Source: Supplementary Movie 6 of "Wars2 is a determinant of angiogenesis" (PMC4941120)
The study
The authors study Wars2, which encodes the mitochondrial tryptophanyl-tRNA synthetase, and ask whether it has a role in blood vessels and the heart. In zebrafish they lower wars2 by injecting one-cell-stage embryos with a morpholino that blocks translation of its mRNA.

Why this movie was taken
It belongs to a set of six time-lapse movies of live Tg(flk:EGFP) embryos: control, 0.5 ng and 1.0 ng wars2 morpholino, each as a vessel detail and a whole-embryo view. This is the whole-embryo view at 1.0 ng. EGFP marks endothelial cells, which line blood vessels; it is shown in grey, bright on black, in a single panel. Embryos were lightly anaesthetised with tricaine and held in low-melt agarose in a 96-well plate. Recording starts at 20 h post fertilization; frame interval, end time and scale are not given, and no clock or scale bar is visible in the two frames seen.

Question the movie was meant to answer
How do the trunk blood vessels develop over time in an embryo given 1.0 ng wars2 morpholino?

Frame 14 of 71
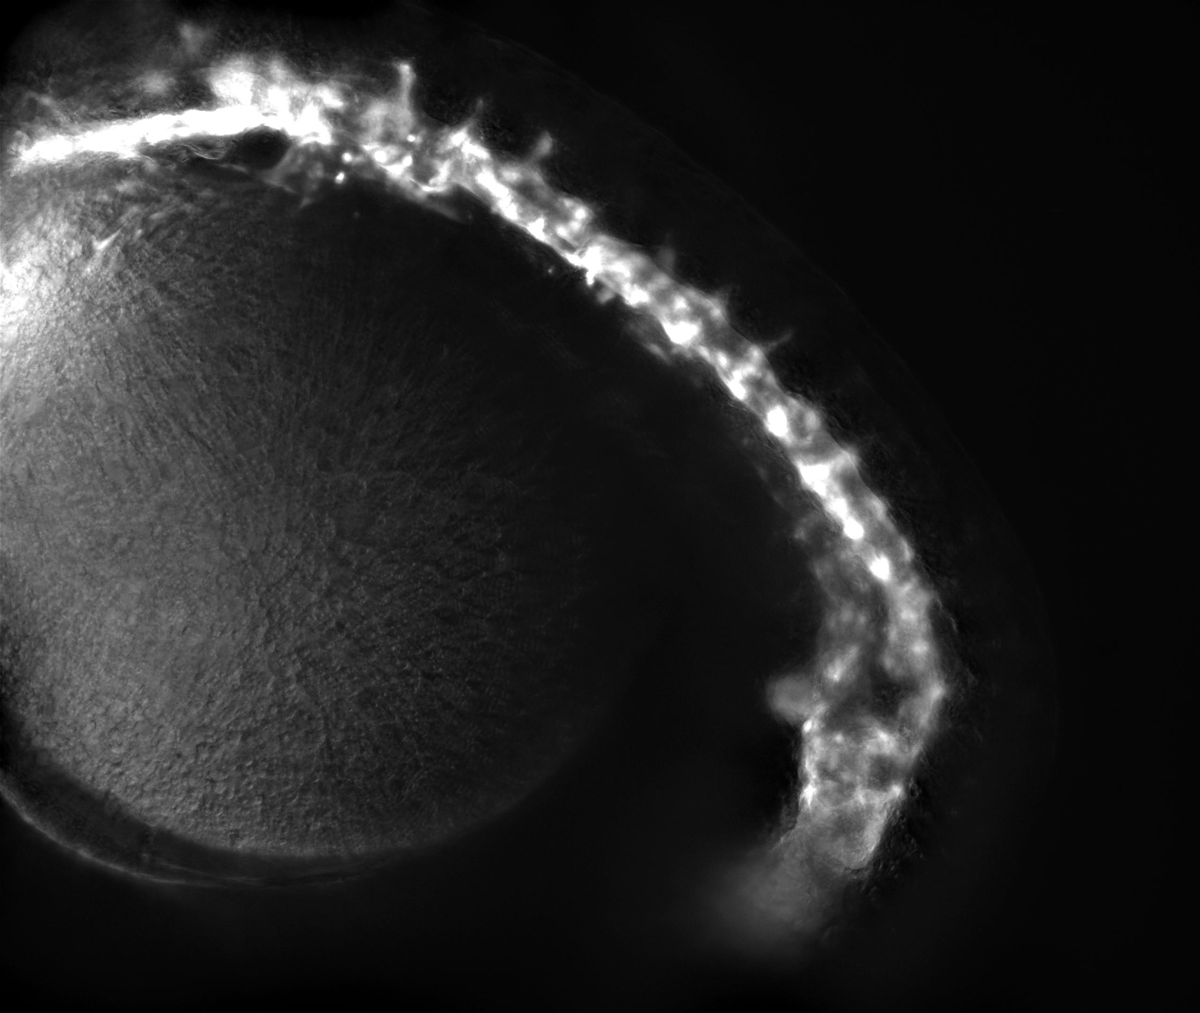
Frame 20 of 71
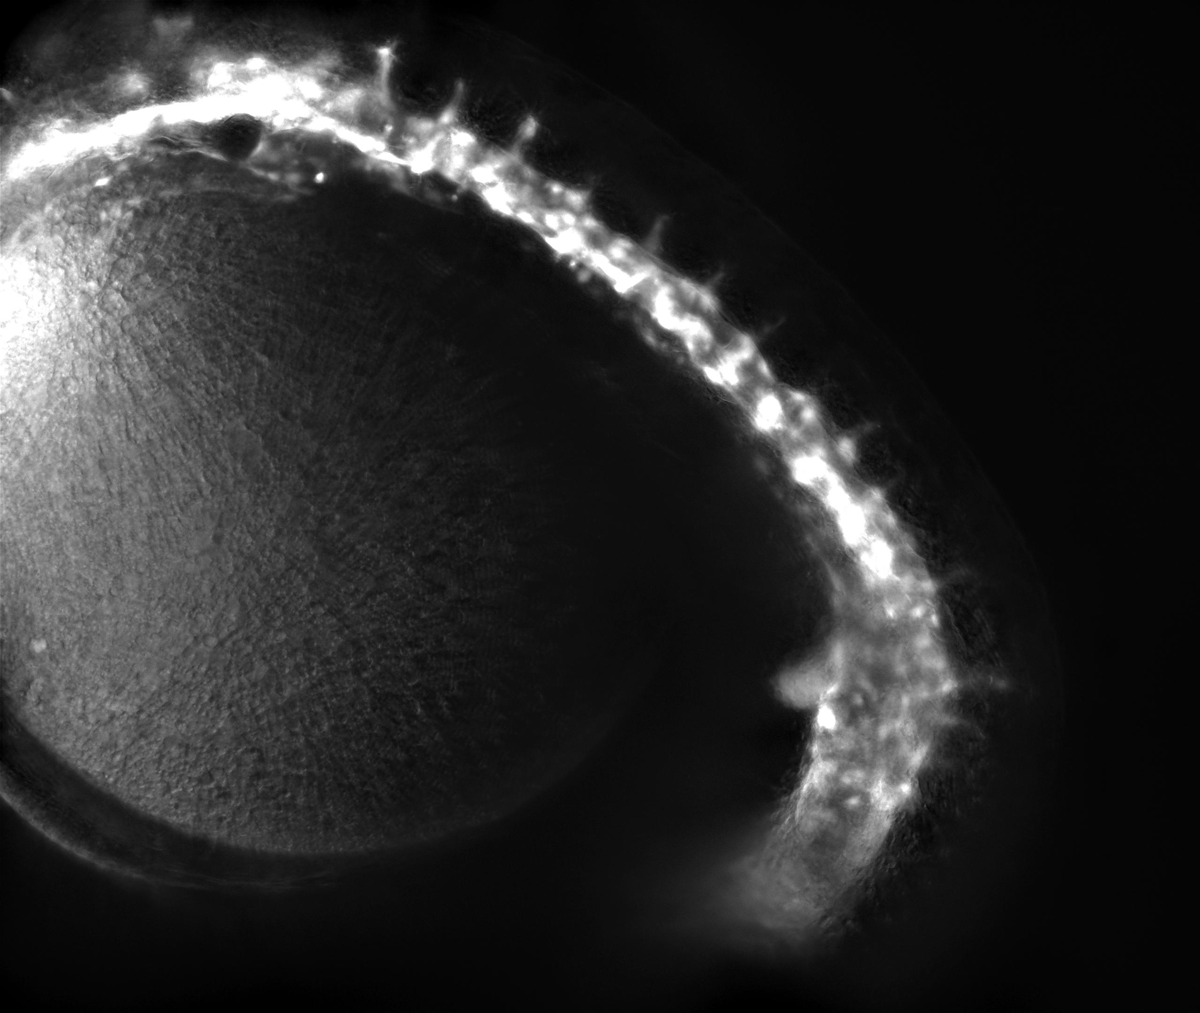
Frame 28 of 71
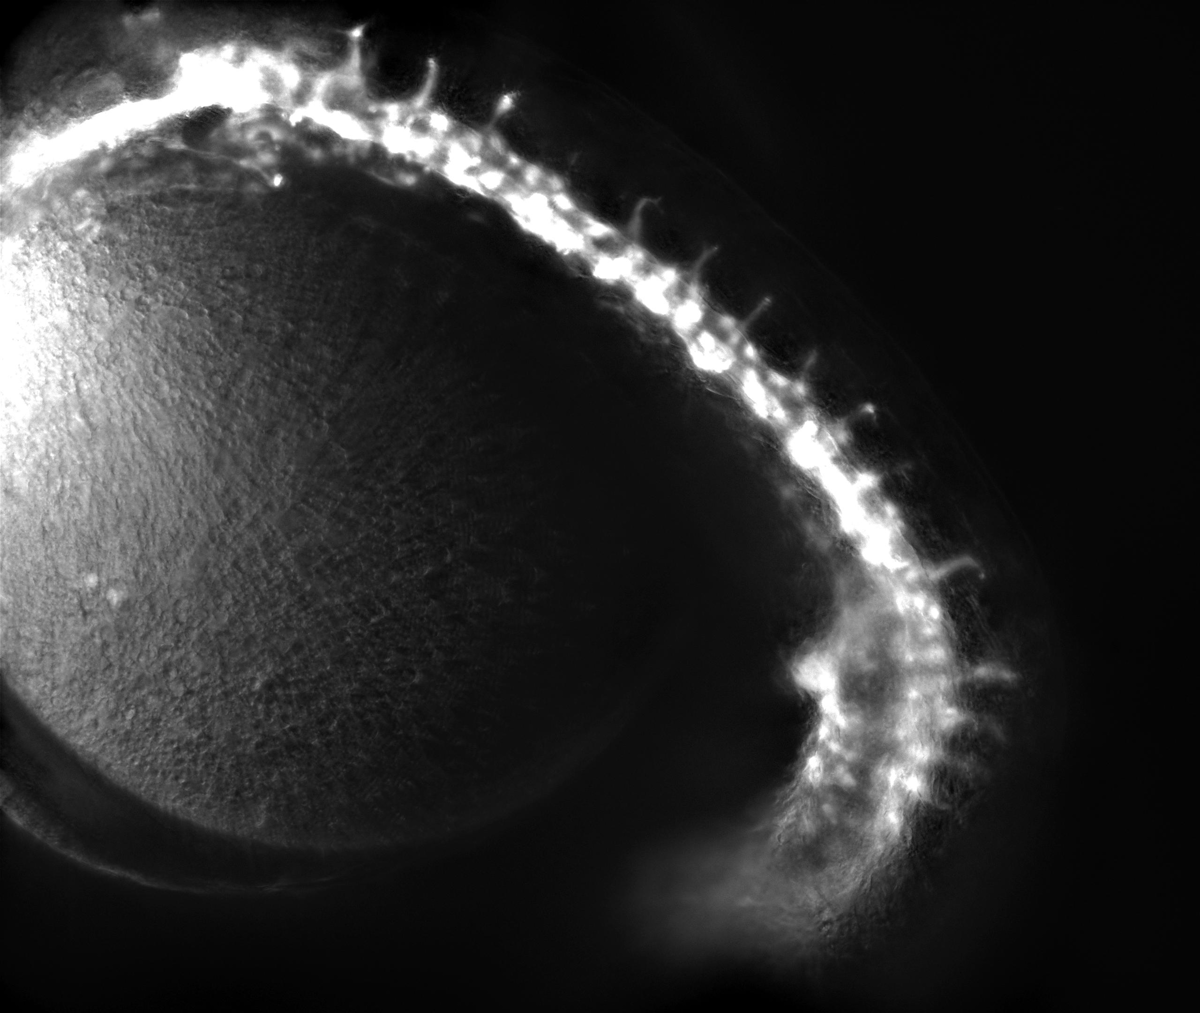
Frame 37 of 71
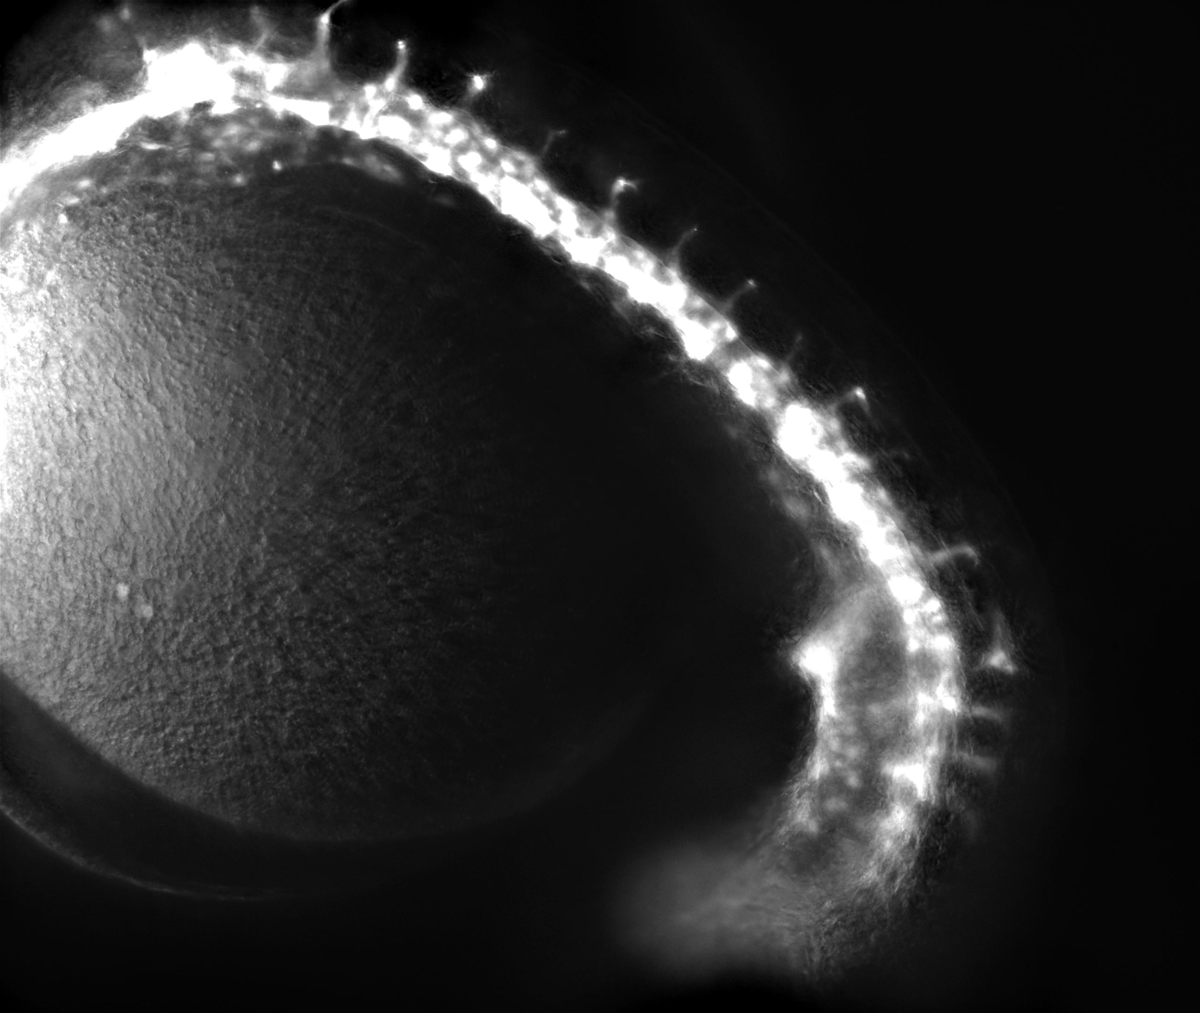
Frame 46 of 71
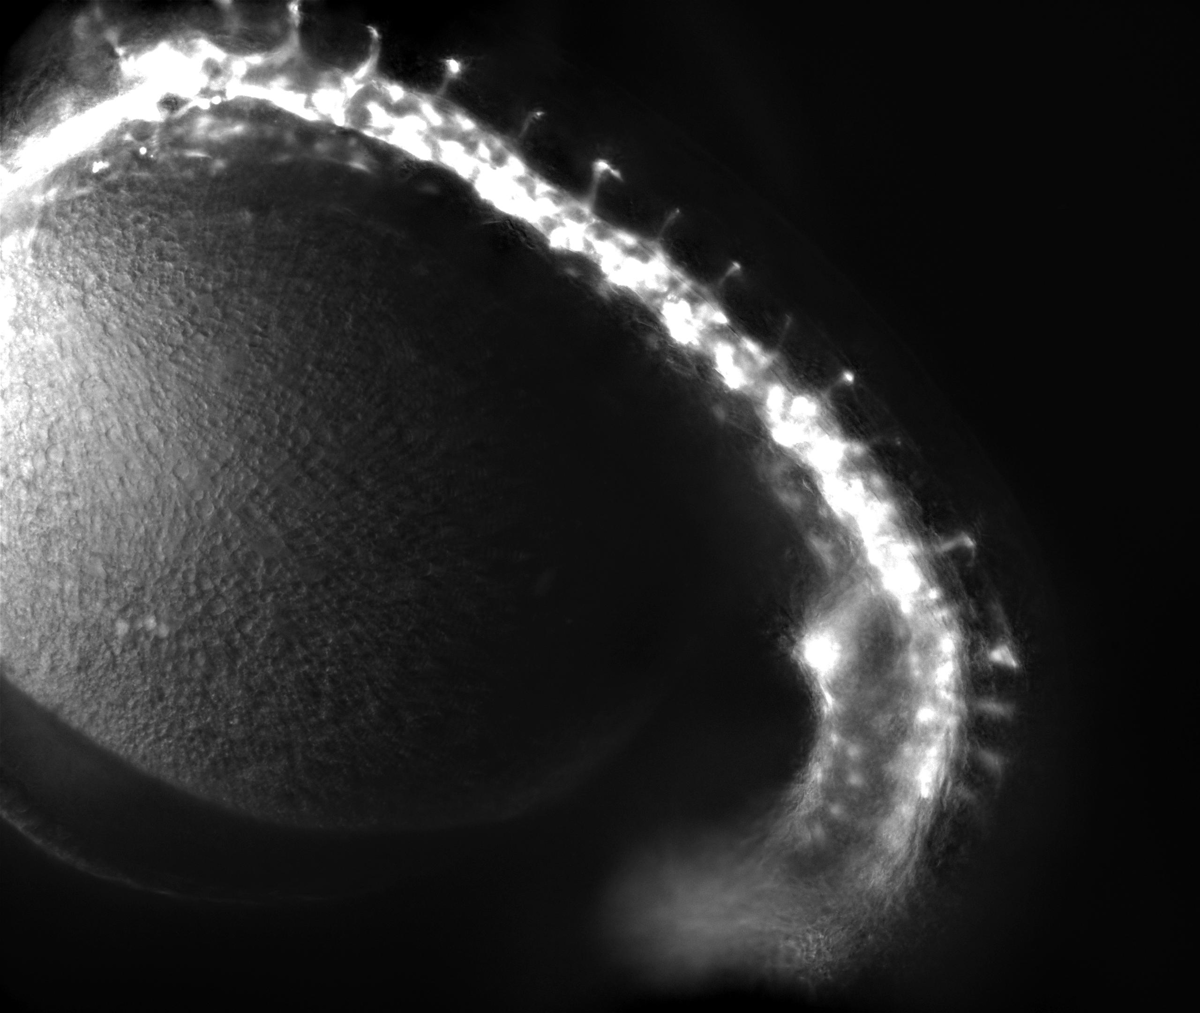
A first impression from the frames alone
A rounded labelled bulb at the tail root becomes an intense focus with fine radiating spikes. The notes never discuss it. From about frame 14 a rounded bulge projects ventrally from the tail root. It brightens through frames 20-37 and by about frames 55-71 is a compact, intense focus with fine rays, while the tail endothelium around it dims. In normal embryos the caudal vein plexus sprouts ventrally near here, and the pronephric ducts and hindgut end at the cloaca. The bulb could be endothelial or blood precursor cells piling up where the vein fails to open, a sprouting knot with filopodia, or fluorescence from the cloaca or from debris. Brightening against a dimming background argues against simple bleaching behaviour. The rays could be filopodia, fin-fold fibres lit by the bright spot, or glare.

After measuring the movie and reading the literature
Glowing knob at the tail root, rays ordinary
In one zebrafish embryo with lowered wars2, a rounded glowing knob near the future vent brightens until the camera saturates and then fades along with the trunk vessels but less than the tail, while the fine "spikes" around it resemble texture seen along other edges of the embryo and are probably not cell protrusions.

Whether this focus depends on wars2, and which tissue it is, cannot be tested here: the control's tail root is beyond the frame edge, there is no marker, and the 0.5 ng embryo lacks the same round form. What follows concerns one embryo.

At its tail root there is a real labelled swelling. It appears as a faint, smooth bump by about frames 7-12, ventral to the dotted endothelial strand, at the boundary of trunk and tail. The first reader's onset at frame 14 coincides with a step in the recording: the local image shifts about 15 pixels and the frame difference rises nearly threefold. The 0.5 ng movie steps at the same frame, so the step belongs to the acquisition.

The swelling then brightens from 151 to 243 by frame 28, is largely saturated from frame 34 to 54, and declines to 224 by frame 71. It does not brighten while the tail dims late in the movie; both dim. The tail dims more, from 198 to 87, so the spot stands out increasingly. Trunk vessels follow the same course as the spot, saturating and then falling to 211, so the spot is not exceptional. Its width does not shrink.

The rays are the weakest part of the claim. By the end, texture is as strong at the dorsal fin edge, where there is no bulb. The pattern persists and drifts slowly over many frames. Against this, it is less persistent than two of three other edges. Fin-fold or skin texture lit by a saturated spot remains the simplest explanation; filopodia are not supported, though a few cannot be excluded.

My leading reading of the swelling, only slightly ahead, is the cloacal region. It is initially smooth, lies outside the endothelial outline, and a diffuse plume later joins it to the trunk. In the 0.5 ng embryo a pale ventral strip leads to a bright wedge, and a pale strip is also present in the control. Endothelial or blood cells in front of an unopened caudal vein are nearly as likely: the reporter labels them, the spot fades like vessels, and endothelial loops occupy the 0.5 ng site early on. I saw no individual cells entering it. Debris is less likely.

The source paper reports only intersegmental and dorsal vessel defects from these movies. Related papers describe caudal vein plexus phenotypes in other morphants; six searches found no match. This is a minor, unexplained local feature of low interest.

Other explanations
1. Endothelial or blood-precursor cells piled up where the vein does not open, about 35%. For: flk reporter, position at the front of the caudal vein, bright strand tip immediately below, fading like trunk vessels, endothelial loops at the 0.5 ng site, reduced flow common in morphants at 72 hpf (Fig. 3c). Against: no separate cells seen entering or moving within the bulge; smooth and round at first. 
2. Dying or extruded cells or autofluorescent debris, about 15%. For: persistent, outlasts the dimming tail. Against: grows smoothly from f7-12 and stays attached. 
3. Sprouting endothelial knot with filopodia, about 5%. Against: streaks persist and drift like edge texture that also occurs without a bulb. A few filopodia cannot be excluded, and the ray texture is the less persistent of the brighter edges. 
4. Pure optical or recording artefact, about 5%. The 13->14 step and saturation shape the apparent onset and intensity, but the object is present on both sides of the step.

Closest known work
Nearest opened: PMC8440837 (passages): morpholino knockdown of another mitochondrial tRNA synthetase, fars2, in fli1:EGFP zebrafish; ISVs reduced, caudal vein plexus assessed at 50 hpf. Same gene class and method; no tail-root bulb in the passages read. Left as new: only an unidentified round focus at the tail root in one embryo. 
PMC3463525 (passages): gata4 morphants have a fused caudal plexus. Same body region and a plexus failure; different gene, no cloacal focus in the passages read. 
PMC7585104 (passages): the cloacal end of the gut stains for senescence from 5 dpf; shows only that this region can stand out, not GFP. 
PMC7653363 (not opened, abstract): slc39a5 knockdown accumulates red cells in the caudal vein plexus; akin to rival 1. 
PMC10119692 and PMC5805328 (not opened): actinotrichia fibres in fins and fin folds, relevant to the rays.

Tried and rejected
Filopodia as the rays: not supported, similar texture at a bulb-free edge. Continued brightening in f55-71: rejected, core 254 (f54) to 224 (f71), a check. Onset at f14: rejected, seen from ~f7-12. Compaction: width did not shrink. Fixed-window trace set aside because it missed the bulb centre. The 0.5 ng peak trace jumps between structures before about f46 and is used only after that: peak/tail ratio about 1.4 at f71 against about 2.6 in the 1.0 ng embryo (224/87), so the wedge is a weak counterpart. Control as a negative: rejected, site out of field. File labels s7 and s8 do not match content: s7 is a vessel detail and s8 a whole embryo whose bright dorsal cells match the 0.5 ng detail. No tool calls remained for further tests at the final check.

